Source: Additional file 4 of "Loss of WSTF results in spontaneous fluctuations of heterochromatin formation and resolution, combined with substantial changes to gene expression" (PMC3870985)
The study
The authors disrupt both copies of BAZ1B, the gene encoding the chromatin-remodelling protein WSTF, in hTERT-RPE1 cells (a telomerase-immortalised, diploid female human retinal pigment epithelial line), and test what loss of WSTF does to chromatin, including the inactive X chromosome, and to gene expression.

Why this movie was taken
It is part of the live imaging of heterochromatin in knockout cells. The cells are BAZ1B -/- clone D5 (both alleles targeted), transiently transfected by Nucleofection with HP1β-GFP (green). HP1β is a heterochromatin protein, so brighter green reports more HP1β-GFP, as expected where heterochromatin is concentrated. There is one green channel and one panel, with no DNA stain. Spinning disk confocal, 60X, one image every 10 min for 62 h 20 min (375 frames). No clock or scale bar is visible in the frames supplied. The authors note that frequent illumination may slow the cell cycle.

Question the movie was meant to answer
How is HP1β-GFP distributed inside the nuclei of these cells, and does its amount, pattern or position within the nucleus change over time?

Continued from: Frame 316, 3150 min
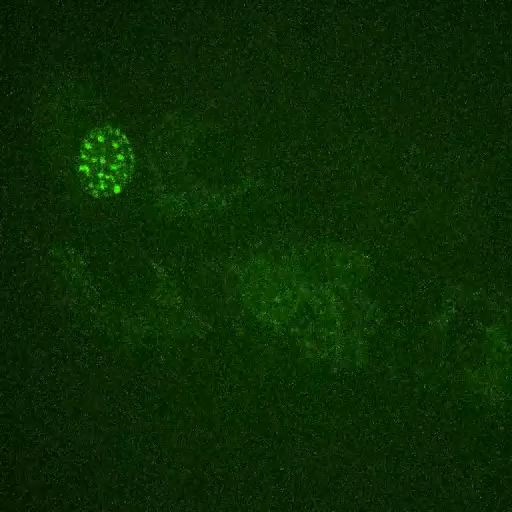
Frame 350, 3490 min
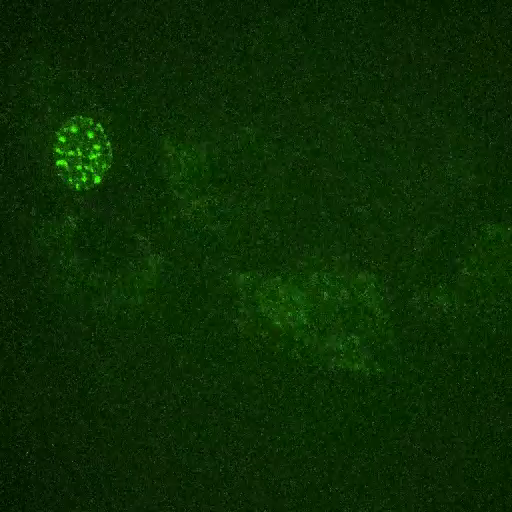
The left cell continues to enrich its heterochromatin foci over another 5.7 hours. Its outline grows by about 7%, the foci brighten by a similar amount, and about sixteen now exceed twice the nucleoplasmic level. The layout itself is almost unchanged: the nucleus turns by less than about 10°, and its lower-pole, side and interior foci keep their places, so existing domains gain HP1β-GFP rather than moving. Some neighbours look joined at 3380–3430 min, then more separate, which fits small local chromatin motion or focal change better than fusion. Fine puncta stud one long margin throughout, probably lamina-associated heterochromatin; in other cells HP1 binds the lamin B receptor.

The nucleus moves about a third of its length away from its neighbours, mostly after 3380 min. The broad cytoplasmic haze beyond it does not shift the same way, so stage drift is an unlikely cause and cytoskeletal pulling a probable one. The cell remains in interphase at 58 hours.

The right nucleus probably remains within that broad haze: from about 3260 min a rounded patch of nuclear size, holding one or two small foci, shows more clearly against it. Untransfected neighbours probably keep migrating, as haze near the opposite field edge moves and briefly rims a dark oval.

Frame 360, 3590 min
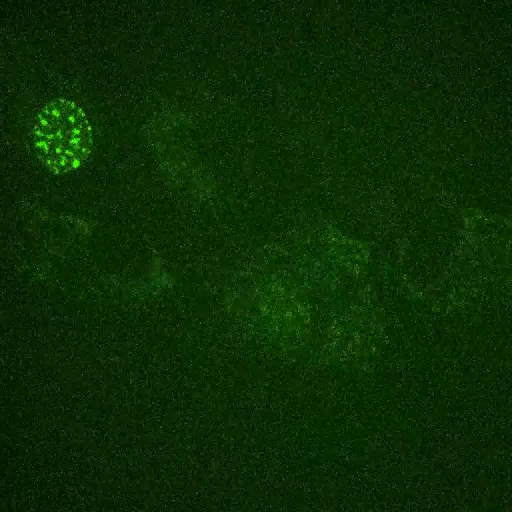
The left cell moves its nucleus a further third of its length away from its neighbours, steadily until about 3560 min and then more slowly, without rearranging its heterochromatin. The nucleus barely rotates, and its HP1β-GFP foci, including the bright one near the lower pole, the side focus and the interior clusters, travel together almost as a rigid pattern. That fits domains held in a shared nuclear framework. Foci brightness and contrast hardly change in these 100 min. Parts of the neighbouring haze shift in a similar direction while one nearer patch does not, so drift may contribute alongside cytoskeletal pulling.

The cell remains in interphase at almost 60 hours, with no chromosome condensation or loss of the nuclear outline.

The broad haze extends its upper side by 3590 min, probably as a cell spreads or migrates. Within it, a rounded patch of nuclear size carries a few small foci, most clearly between about 3530 and 3590 min. It is continuous with the patch followed earlier and is probably the right cell's nucleus, still holding HP1β-GFP in heterochromatin at a very low reporter level.

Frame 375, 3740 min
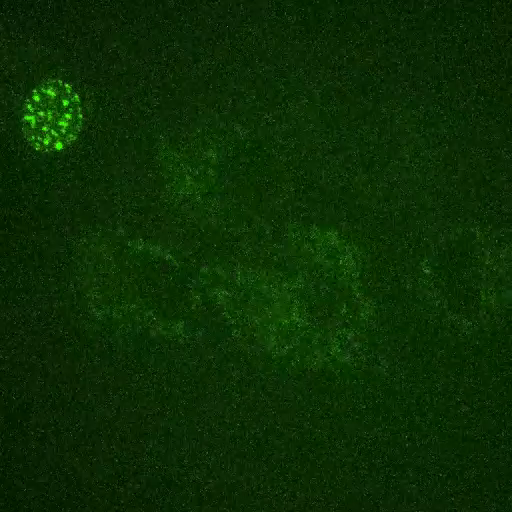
The left cell moves its nucleus a further third of its length away from the neighbours, fairly steadily, while keeping its heterochromatin layout. The nucleus turns about 15-20° by 3640 min, then swings back slightly. Its lower-pole and side HP1β-GFP foci turn through similar angles, and the interior foci and fine peripheral puncta keep their relative places, again fitting domains held in one nuclear framework. Haze from the cell below moves the opposite way, so shared drift cannot explain the separation; probably both cells are migrating. That haze rims a dark oval by 3740 min, supporting untransfected cells with autofluorescent cytoplasm. The right cell's nucleus probably persists as a faint round patch with small foci, clearest around 3590–3700 min and poorly defined by the end.

The left cell ends in interphase, with no visible division in over 62 hours. Its nucleus has nearly 80% more outline area than at the start, and about twenty foci stand well above a nucleoplasm about 40% dimmer, against about six at first. Most domains already existed, so this is chiefly a gradual enrichment of HP1β-GFP in established sites, with a few more becoming resolvable, rather than relocation. Without a control or DNA stain, the movie cannot show whether their number or size is abnormal, or which is the inactive X.

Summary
HP1β binds H3K9-methylated chromatin and GFP-HP1 at heterochromatin turns over with a half-time of about ten seconds (PMC2701926), so a lasting focus marks a stable domain with renewed protein. Two WSTF-null cells start in interphase, and both move and turn their nuclei, probably through cytoskeletal forces on the envelope. Foci turn with the nucleus, as expected of anchored domains.

The left nucleus changes slowly. Until about 1000 min it holds a bright diffuse pool with about six strong foci. The diffuse pool falls to about half by 2400 min, while foci grow more prominent from about 1400 min. Total signal then rises, mainly in foci. By 3740 min about twenty strong foci stand over a darker nucleoplasm, and the outline is nearly 80% larger. The right nucleus creases around 1010 min and indents repeatedly from 1330 min. Its reporter fades gradually from the start, but its two main foci persist and draw closer between about 1530 and 1860 min. It is hard to see after 2800 min, probably surviving as a faint patch with small foci. Neither cell visibly divides while it can be followed.

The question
Mostly answered for pattern. HP1β-GFP forms peripheral and interior foci over a diffuse pool. In the left cell its amount first falls by about a quarter, then rises above the starting level, and the pattern shifts from diffuse toward focal. The edge is no sharper late on, so focus alone does not explain this; flattening and reporter level may contribute. Position hardly changes there: early foci keep their places while weaker ones become prominent. In the right cell the two foci come nearer, and contrast over nucleoplasm stays about the same. These foci may be the transient heterochromatin blocks reported in human cells lacking BAZ1B, which are enriched in H3K9me3 and HP1 and resolve before the cycle proceeds (PMC8536118). In the authors' Additional file 2, a large block in one nucleus of this clone fades within about 5 h and the cell divides later; here the left cell's foci build up for about 40 h without resolving. Two cells, without a wild-type control or DNA stain, cannot attribute this to WSTF loss or identify the inactive X.

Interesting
1. The left nucleus enlarges while its foci gain HP1β-GFP, without division. This could mean block formation in a stalled cell cycle, a senescence-like state, DNA content increase or flattening. I am sure of the enlargement and rising contrast, unsure of the cause. Test with z-stacks, DNA content, EdU, p21 and H3K9me3 staining, against wild-type and reporter-only controls.

2. The right nucleus repeatedly indents along one side (1330-1480 and 1880-2410 min), then recovers a fuller outline. The centrosome, another perinuclear structure or an unlabelled neighbouring nucleus may press on the envelope, or a lobe may fold. I am confident of the notch, not its cause. Test with lamin, centrosome, DNA and actin markers, and LINC disruption.

3. The right nucleus's two main foci halve their separation in about 5.5 h, then stay a close pair for hours. The domains may move together, or the nucleus may roll so that they overlap in projection. Confidence in the approach is good, in true contact low. Test with z-stacks, a lamina marker and Xist or centromere labels on the same cell.

